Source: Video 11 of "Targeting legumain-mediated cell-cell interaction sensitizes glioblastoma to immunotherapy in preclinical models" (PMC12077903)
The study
The authors ask what legumain (LGMN), a protease made by tumour-associated macrophages, does in macrophages and in glioblastoma cells, using cultured cells, mouse tumours and patient sequencing data.

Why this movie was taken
It belongs to a pair (Videos 11 and 12) from a motility experiment on THP1 cells, a human line differentiated into macrophages, with the LGMN inhibitor RR-11a (20 nmol/L). The supplement does not say which of the pair is untreated and which received RR-11a; control first is likely but unconfirmed. Single panel, 704 by 520 pixels. Cells in a 96-well plate were imaged in an Incucyte every 15 min for 24 h, which fits the 97 frames. The grey image appears to be transmitted light, with no fluorescent marker mentioned. The coloured circles and lines are an overlay from the tracking program TrackMate; the colours run from blue at left to red at right, and their meaning is not stated. No clock or scale bar is visible.

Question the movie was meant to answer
How do THP1 macrophages move over a day in this condition, and how fast, for comparison with the paired movie?

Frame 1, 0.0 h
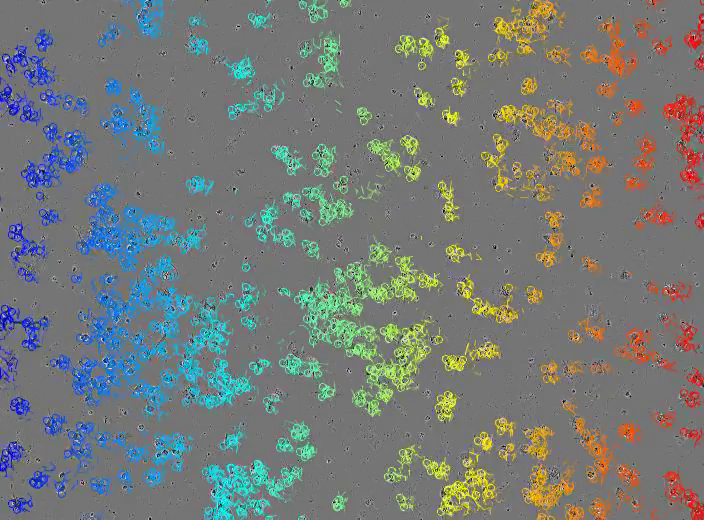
These are THP1 cells, human monocytic leukaemia cells differentiated into macrophages and settled on the floor of a culture well. Macrophages of this kind generally crawl by pushing out actin-rich protrusions, gripping the substrate through integrins and pulling the rear forward with myosin. Without a directional cue, they tend to wander and turn rather than migrate together. Legumain is a cysteine protease that works mainly in the endolysosomal system and can also be secreted (PMC9788469); RR-11a blocks its activity. The paired movies ask whether that activity affects macrophage movement, but which condition this one shows is unconfirmed.

At the start, the macrophages are unevenly spread over roughly a quarter of the ground: many sit in larger patches, others stand alone or in twos and threes. The separate bodies are nearly uniform in size, about two circles wide, and each carries several overlapping circles. Such a body is probably one macrophage detected several times, so circles overcount cells. Cell-cell adhesion or uneven seeding could explain the patches. Trails already surround the cells at time zero, so they cannot record past movement within the movie and probably display whole or upcoming tracks. Most are short and point in mixed directions, hinting at local wandering or at circles hopping within one cell. Protrusions are not resolved.

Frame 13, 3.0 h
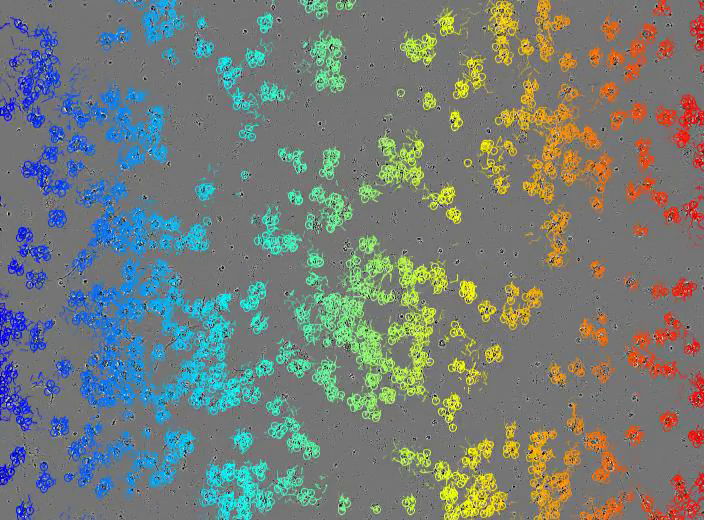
The macrophages are moving locally and largely independently over these three hours, while the ground they mark already grows from about 27% to 35% of the field. The large patches keep their places while their edges and inner gaps change shape. Below the middle of the field, three neighbouring macrophages, each a body with several circles, become a loose chain of four; the uppermost thickens and is two bodies by 3 h. That could be a division, or two touching cells coming apart. A block near the top also separates into two columns. Bodies that stay separate shift by less than their own width, with no strong shared direction, which fits slow crawling without a strong attractant gradient.

Separate bodies hardly change size, so flattening of lone cells does not explain the gain, and nearly all new ground lies beside existing cells, which argues against late settling from the medium. Differentiated THP1 cells largely stop cycling (PMC7347797), so division alone is also an awkward explanation; extra detections remain possible.

Cells in the patches probably hold together through weak, renewable contacts, or get in each other's way. Some trails that began without circles, such as one above the central patch, now have marked cells nearby, supporting the idea that trails include upcoming paths.

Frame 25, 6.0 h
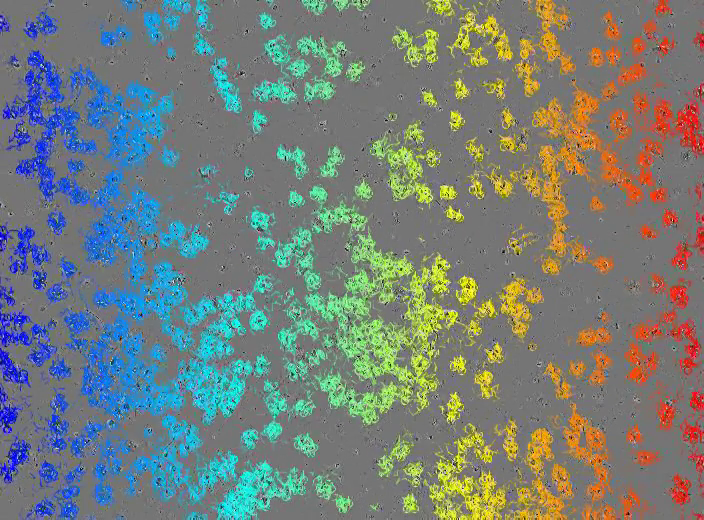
The macrophages keep reshuffling locally, making and breaking contacts without moving together, and the ground they mark rises steadily to about 41%. The large central patch holds its place but partly fills an internal gap, while cells above it extend until they nearly bridge to its upper edge. On the upper right, separate bodies link into a long strand, whereas a compact column near the top spreads into a looser cluster. Contact and separation occurring together fit independent crawling with temporary adhesion better than a shared attractant. Many separate macrophages still move by less than their own width.

Below the central patch, one isolated body at 4.5 h is flanked by a second at 4.75 h, and by 6 h the two are similar in size and drawing apart. A division would look like this, but so would a tight pair separating, since the overlay hides nuclei and protrusions alike.

At 4 h, cells across the field stretch along one axis for a single frame and then recover with no net displacement, so that is an imaging or detection fault rather than a burst of migration, and it could inflate measured speeds.

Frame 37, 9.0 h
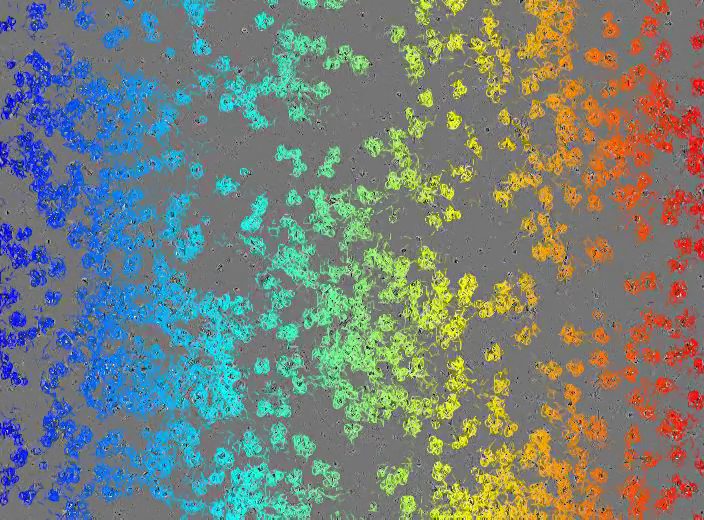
The macrophages keep exchanging contacts locally, and the links they form are short-lived, while marked ground climbs at the same pace to about 50%. Near the top, the narrow column reaches the neighbouring loose cluster and joins it as a branched strand, while on the upper right the long strand seen at 6 h breaks, leaving a compact group at its lower end. The block above and to the right of the central patch loosens into a chain, and the patch itself opens new gaps but stays put. Below the patch another single body becomes two at about 6.8 h, again either a division or a pair coming apart. Two separate bodies just above the patch, probably single macrophages, barely move, so motility is uneven; stronger adhesion or weaker polarity could explain that. Opposing changes side by side still argue against a shared attractant.

At 7.5 h cells across the field stretch along one axis and at 8 h along the perpendicular one, each for a single frame with a normal frame between. Macrophages would not do this together, and nothing is displaced, so a focus, imaging or spot-detection fault is likelier and could inflate speeds.

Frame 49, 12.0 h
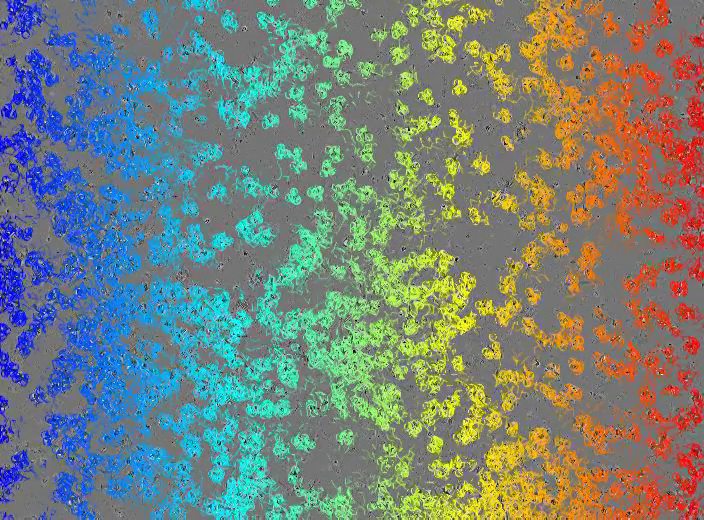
The macrophages continue to occupy open ground at the pace they have kept since the start, about 2.5% of the field per hour, reaching 58% by 12 h. What changes is the arrangement: between the large left-hand and central patches, separate cells extend and link until chains nearly bridge the lane. A group at the upper left of the central patch lengthens into a slanting band reaching toward those chains, while the patch opens a cleft beside it. Small groups also appear in the gap below the top edge. The two stationary bodies just above the patch still hold their places, so motility remains uneven.

Local crawling and exchange of cell-cell contacts probably explain this rearrangement; no shared direction emerges. The gain is spread across the field, only slightly larger toward the two sides than in the middle. It need not mean more cells: a focus change could yield extra detections per cell. Flatter cells are less likely, because bodies that remain separate do not grow. Division is possible but weak, since differentiated THP1 cells largely stop cycling (PMC7347797). Track counts and speeds could therefore shift without a matching change in motility.

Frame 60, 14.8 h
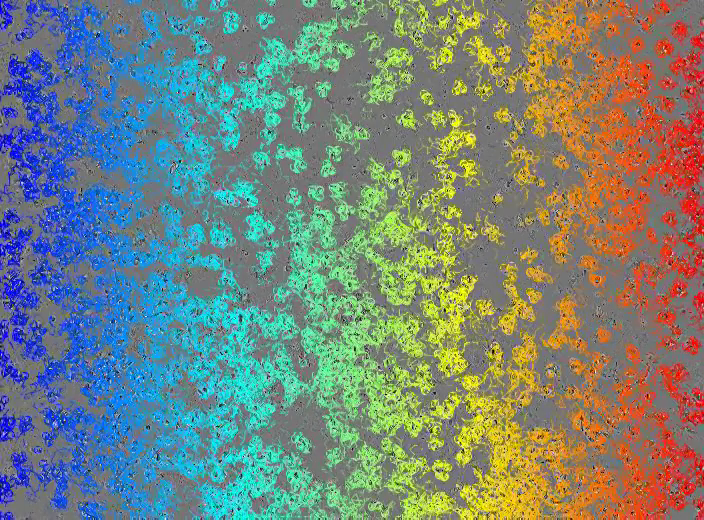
The macrophages continue to spread into the ground between patches, somewhat faster than before at about 3.4% of the field per hour, and contacts that were tentative at 12 h have thickened into broad bridges. The slanting band widens and closes the cleft beside it, so it is now part of the central patch. That patch also merges further with the left-hand one, while cells extend up from the lower right-hand patch toward its edge. Gaps remain, including one below the central patch, and separate bodies above it scarcely move. This still fits local crawling with uneven motility; filling of space need not involve attraction.

One compact group left of the band stretches downward from about 13.8 h and briefly links with a few cells below it at 14 to 14.5 h, then the link thins. Those lower cells are already marked by 13.2 h, so the group does not shed them; two sets of neighbours touch and partly let go.

Marked ground reaches about 68% without a jump, on both sides and in the middle alike. A steady rise is compatible with moving or added cells, although gradual gains in detection cannot be excluded.

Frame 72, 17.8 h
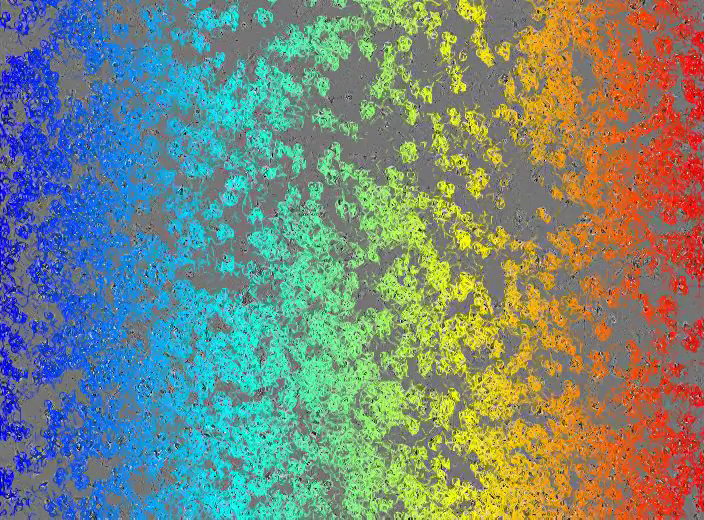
The macrophages are closing much of the ground between patches while opening spaces elsewhere, so they are rearranging as well as spreading; marked ground reaches about 77%. The gap below the central patch narrows from about 15.8 h and is mostly covered by 17.2 h, as cells enter from both sides and the small group inside it is absorbed. Chains to the right of the central patch also thicken toward the lower right-hand patch. Meanwhile new clefts open within and to the right of the central patch, and open ground persists near the top. Of the two stationary bodies above the patch, one becomes attached because the patch advances to it, and the other keeps its place in open ground. Contact therefore does not show that the first had begun to move.

Slow crawling with looser contacts could explain this filling without an attractant.

At 17.2 h the circles become unusually distinct and evenly spaced, then crowd again by 17.8 h; that is probably a focus or detection change, which could break tracks and distort speeds.

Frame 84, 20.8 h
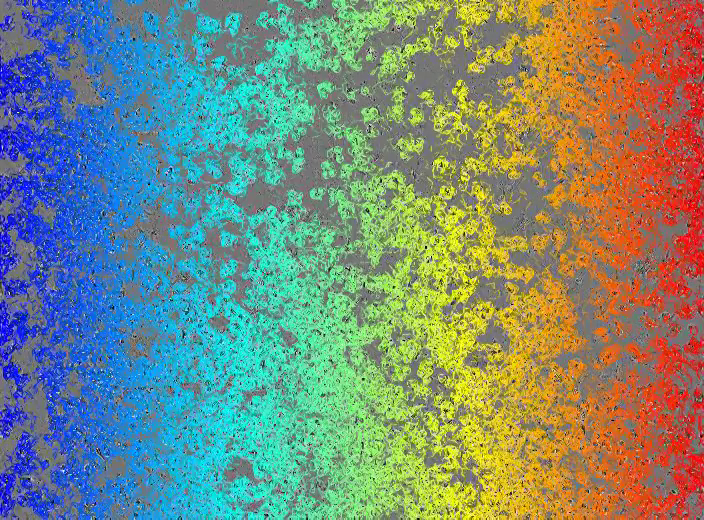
The macrophages are still trading contacts, but to the right of the central patch they now close ranks as well as spread. Loose chains there thicken from about 18.8 h into a nearly continuous block by 19.8 h, and open ground persists on its far side. One compact group in that ground barely moves for three hours while its neighbours rearrange, so low motility is not confined to the groups noted earlier. Elsewhere, cells fill much of the gap left of the central patch, yet a small hole opens within the lower sheet from about 19.2 h, and the upper middle remains sparsely occupied.

Local crawling combined with renewed adhesion or crowding could build the block. A local attractant is possible, but no field-wide convergence supports one. Detections also grow denser, so flatter cells or altered focus may exaggerate the filling, and individual speeds remain uncertain.

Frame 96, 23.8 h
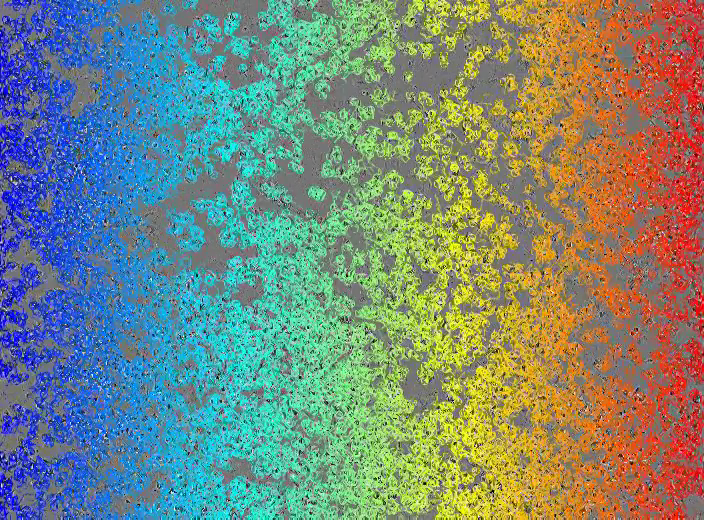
The macrophages stop gaining ground: marked area peaks at about 86% near 22 h and then slips by two or three points, as cells reopen some ground while closing other gaps. Crowding may leave little room to spread, but a drop in detection could also contribute. At the upper left of the central patch, small gaps between cells begin to widen and join by about 21.2 h, and by 23.2 h they form a broad cleft through ground that was better filled at 20 to 21 h. Small gaps below the patch merge into one hole, while the gap beside the right-hand block mostly fills. Above the patch, loose cells link into a branching strand running down to its edge, though open ground persists near the top. One separate body just above the patch still sits where it was hours ago.

Local crawling, with contacts forming and failing, probably explains these opposite changes; neither a shared attractant nor progressive flattening alone would.

Circles turn distinct and evenly spaced at 22.2 and 23.2 h, crowding between, which points to focus or detection changes. Over the day, the macrophages move persistently but mostly locally and unevenly; speed, and any effect of legumain, needs validated tracks and the paired movie.

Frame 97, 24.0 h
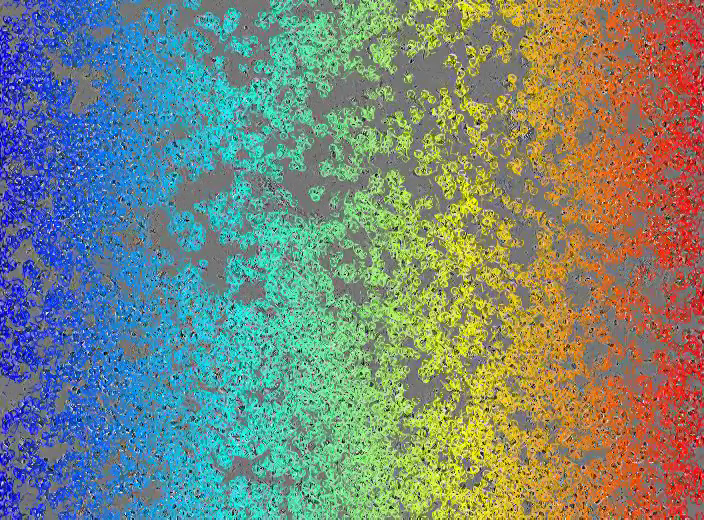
The macrophages largely hold their arrangement over this last 15 minutes, as expected for slow crawlers that shift only slightly between frames. The compact group inside the cleft at the upper left of the central patch stays in place, as does the small isolated body above the patch, probably a single macrophage. The cleft that was open by 23.2 h persists, which suggests that cells really did pull apart there. Its edges differ slightly: its outer end looks more filled, while open ground extends down toward the small hole below. One frame cannot separate this from detection flicker.

Along the left edge some gaps look fuller than 15 minutes earlier, but they only return to their state over the preceding two hours after a one-frame dip. This is detection flicker rather than spreading, and total marked ground is unchanged at about 83%.

The day therefore ends with no sign of collective migration or of movement stopping; legumain's effect remains untested here.

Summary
THP1 macrophages generally crawl by gripping the substrate, pushing out actin-rich protrusions and pulling up the rear; the overlay hides this machinery here. At 0 h they sit in uneven patches and as separate bodies of similar size, each carrying several circles and each probably one cell. From 0 to 9 h cells and small groups link and part, while the large patches stay in place. Separate bodies that could be followed for hours moved a median of only about a fifth of their width in 2 h, a measure biased toward the stillest cells. This fits independent crawling with temporary contacts. Marked ground rises from the first hours, not in a late burst: 27% at 0 h, 41% at 6 h, 58% at 12 h and 77% at 17.8 h, fastest around 10.5 to 18 h. Bridges join neighbouring patches by 14.8 h, the gap below the central patch is mostly covered by 17.2 h, and a block forms to its right by 19.8 h. Cover peaks near 86% at 22 h and ends at 83% as a cleft reopens. No collective direction emerges.

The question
This movie answers partly. It shows how the macrophages move: locally, unevenly and without a strong shared direction, making and breaking contacts throughout. The clearest evidence is regrouping between 0 and 9 h, bridging at 12 to 14.8 h and the cleft that widens from about 21.2 to 23.2 h.

It does not give a reliable speed. One cell probably carries several circles, so a track can hop within a cell; trails probably include future paths; there is no scale bar; and single-frame faults at 4, 7.5 and 8 h, with changes in detection near 17.2, 22.2 and 23.2 h, could break or swap tracks. The comparison is also unequal: the paired movie starts with about 60% of its ground marked and exceeds 90% by about 7 h, so crowding differs as well as treatment. Which movie received RR-11a is unconfirmed, so legumain's effect cannot be judged from this movie.

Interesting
1. Marked ground triples although separate cells move little. Separate bodies do not enlarge, which weakens flattening, and new ground almost always lies beside existing cells, which weakens late settling. Several single bodies become two, at about 3, 4.8 and 6.8 h. These could be divisions or pairs coming apart, but PMA-treated THP1 cells largely stop cycling (PMC7347797), and extra detections may add to the rise. Confidence in a real increase is moderate, in its cause low. A nuclear label with EdU would separate division from dispersal.

2. One body just above the central patch stays at nearly the same spot from at least 4.5 h to 24 h while neighbours come, go and fill the ground; a second is reached by the advancing patch rather than moving to it. Firm adhesion, weak polarity or a damaged cell could explain this. Confidence that it is stationary is high, in the cause low. Live actin and adhesion reporters with a viability dye could test this.

3. Both sides and the lower field fill to about 90% while the upper middle reaches only 60%. It also began emptiest, at about 15%, so starting density may explain most of the difference; substrate, a local cue or uneven focus could contribute. Confidence in a separate biological cause is low. Replicate fields, whole-well imaging and raw images checked against nuclear counts would help.

